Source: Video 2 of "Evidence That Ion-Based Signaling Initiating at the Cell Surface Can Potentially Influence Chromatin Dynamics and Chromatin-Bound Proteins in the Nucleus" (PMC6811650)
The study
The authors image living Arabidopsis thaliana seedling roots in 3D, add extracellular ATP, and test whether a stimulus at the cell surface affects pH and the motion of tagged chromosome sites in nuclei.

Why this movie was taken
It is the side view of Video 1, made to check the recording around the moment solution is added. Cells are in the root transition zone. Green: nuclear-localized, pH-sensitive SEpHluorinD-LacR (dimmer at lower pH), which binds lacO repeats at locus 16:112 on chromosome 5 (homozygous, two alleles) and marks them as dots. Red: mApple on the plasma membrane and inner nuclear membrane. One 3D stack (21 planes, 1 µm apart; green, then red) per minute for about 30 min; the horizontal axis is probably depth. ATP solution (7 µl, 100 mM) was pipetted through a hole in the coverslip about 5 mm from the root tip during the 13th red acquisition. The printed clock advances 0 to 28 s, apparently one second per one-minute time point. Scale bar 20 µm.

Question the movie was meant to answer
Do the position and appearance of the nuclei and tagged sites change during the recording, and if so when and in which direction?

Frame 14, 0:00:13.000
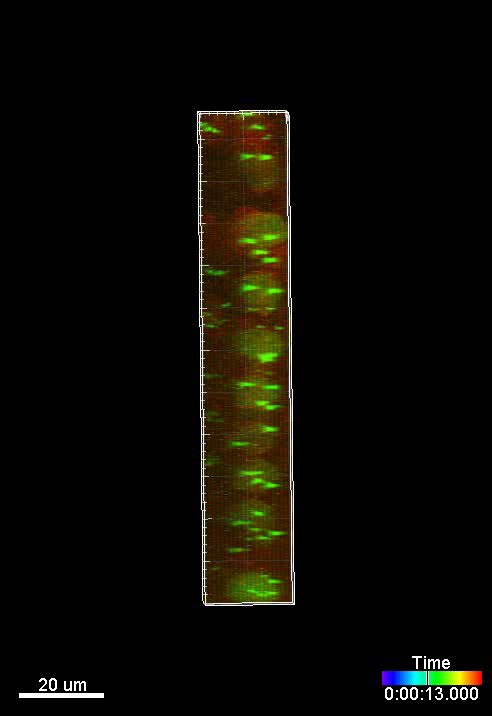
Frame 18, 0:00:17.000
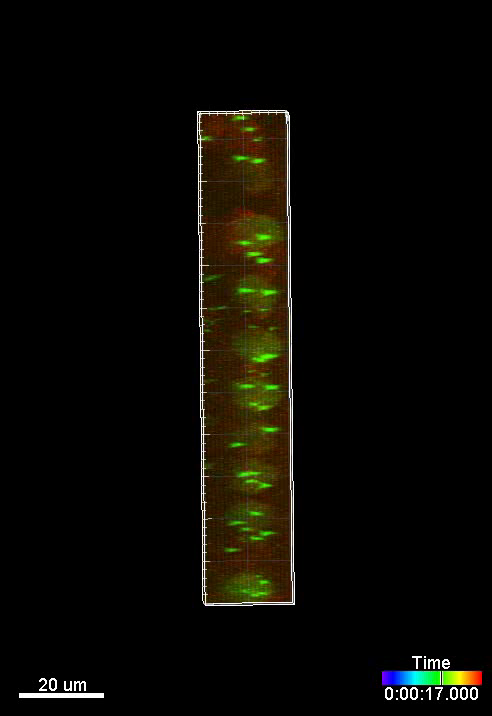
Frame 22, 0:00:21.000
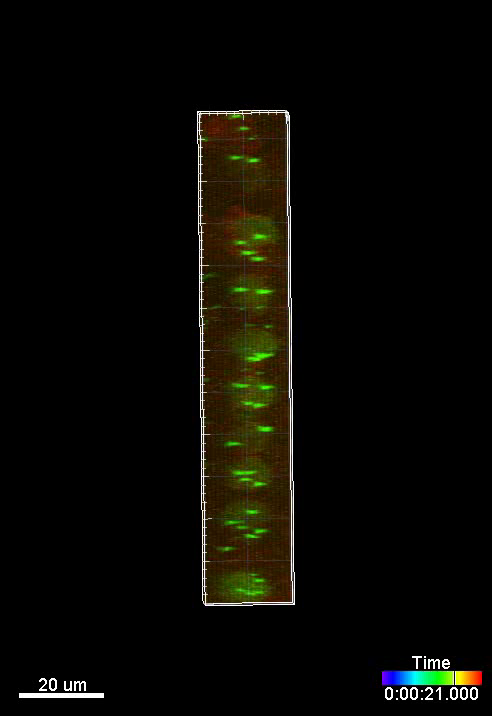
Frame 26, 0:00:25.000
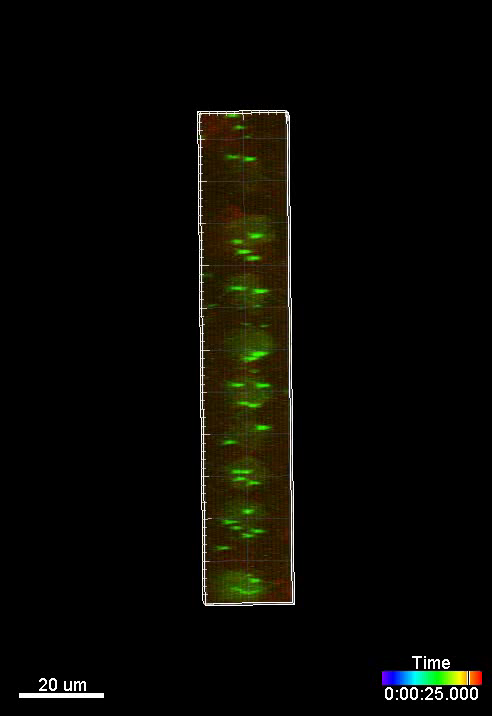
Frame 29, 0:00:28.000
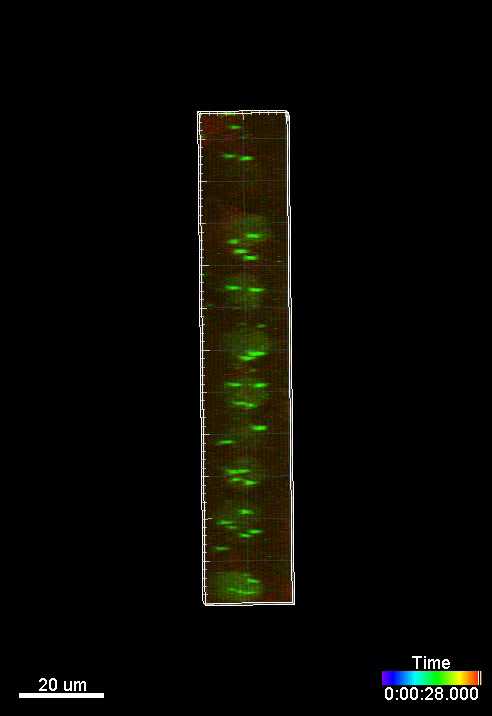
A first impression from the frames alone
Lasting, nearly simultaneous step-down of the nuclear SEpHluorinD haze, one stack after the displacement. Frames: nuclei keep their haze in the first stack after the jump (frame 14), then every one dims by about a fifth in frame 15 and mostly stays dim, while mApple falls only about 8%. All nuclei dim within one sampling interval, with no visible wave along the file. Knowledge: SEpHluorin dims as pH falls, and other work reports transient, pH-attributed dimming at root membranes after ATP, so a step lasting to the end would be different. Inference: a sustained fall in nuclear pH fits, but a mechanical response to the push, lower excitation or altered optics also fit. Free diffusion over 5 mm is too slow, so ATP itself as the trigger needs bulk flow or a relayed signal.

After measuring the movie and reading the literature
Nuclear pH-sensor glow drops after ATP, partly recovers
Within about two minutes of adding ATP solution to one root, the pH-sensitive green glow fell by about a fifth in all 10 nuclei measured and then partly came back in some of them, a drop the authors already plotted for the tagged dots in this recording and attributed to acidification.

The first reader saw every nucleus lose about a fifth of its green haze one stack after the root jumped. What could not be tested comes first: there is no mock or pH-insensitive movie here, and Video 1 is the front view of the same recording, so this is one root and the cause rests on published figures.

The drop itself is real. In 10 of 10 measurable nuclei, haze at frame 15 is 0.74-0.86 of frame 14, while all 11 earlier intervals changed by at most 2.3%. In the side view 7 of 8 boxes agree and one does not, probably because of dot masking. Simple optics explain little: mApple around the same nuclei falls only to 0.95-0.98, and the depth jump came one frame earlier with no loss of haze. Some measurements go the other way. mApple over the nuclei falls about 8%, extranuclear green near two nuclei falls 7-8%, and several bright dots barely change. A small optical share is likely.

'Lasting' is only partly right. Three of 8 nuclei, neighbours in mid-file, are back at their own bleaching trend by frame 18; five of 8 remain below it at the end. Much of the late dimming is bleaching.

The source paper already holds the finding. Figure 3D plots the dots of this experiment with the same shape, Data Sheet 8 shows single nuclei, and Data Sheet 3 measures one such fall between frames 14 and 16. Buffer gives no mean step, and pH-insensitive fusions show only small or brief disturbances. Free nucleoplasmic sensor falls and recovers after ATP. An earlier paper by the group reports the same kind of response at membranes.

A fall in nuclear pH is the best explanation of the drop, at about 80%. It is inferred from an intensity-only sensor. Kinetics vary: the repeat in Figure 5C takes about 7 minutes and the inner-membrane sensor about 10, so the one-minute step is not a constant feature.

What is left unreported is the uneven recovery. It correlates with distance from the field centre (Spearman -0.82, 10 nuclei), which argues for caution, although not with local mApple (0.12). It is a lead from one root, not a result.

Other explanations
1. Optical or excitation change from displacement, about 8% as main cause. For: depth jump one frame earlier; mApple over nuclei -8%; extranuclear green -7 to -8% near 2 of 10 nuclei. Against: surrounding mApple falls only 2-5% around 10 of 10 nuclei, no depth or sharpness change. It probably adds a few per cent.
2. Mechanical response to the push, about 5%. For: push and ATP coincide. Against: buffer, added the same way, gives no mean step (Fig. 3E). Not testable in the movies.
3. Bleaching, about 1% for the drop. Against: 11 of 11 earlier intervals change by 2.3% or less, and haze later rises. It explains much of the late dimming.
4. Another ATP effect on the reporter or nucleus (quenching, protein loss), about 5%. For: intensity-only sensor. Against: published pH-insensitive LacR fusions do not step comparably.
5. Display scaling or rendering, about 1%. Against: background barely changes and nuclei diverge within the same frames.

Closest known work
Nearest: PMC6811650 (source; opened). Same recording, reporter and step, with buffer and pH-insensitive controls. Left as new: only that the haze follows the dots, and that 3 adjacent mid-file nuclei of 8 recover.
PMC4603945 (opened in passages): ArcLight and SEpHluorinA227D at plasma and nuclear membranes dim after 2 mM ATP, with a small initial peak and gradual return, attributed to pH; differs in location (membranes) and wide-field imaging.
PMC6943698 and PMC10286661 (not opened; abstracts): ATP-evoked calcium signals and waves in Arabidopsis roots; same stimulus, calcium not nuclear pH.

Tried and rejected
First Video 1 registration failed on a library argument and was replaced by a correlation search. Side-view box N6 is not counted as a drop. A changing dot mask was replaced by one fixed mask; the drop held in 10 of 10 nuclei. Near-saturated dot peaks were not used to size the step. Absolute pH was not computed because the movies are rendered 8-bit projections. Optical explanation of the uneven recovery: no correlation with local mApple, but a strong correlation with distance from field centre, so left open. Repeated or spliced frames: none apparent in frame differences apart from the jump around frames 13-14. Searches found no independent study of nuclear pH in plants after ATP; this is a limited search.

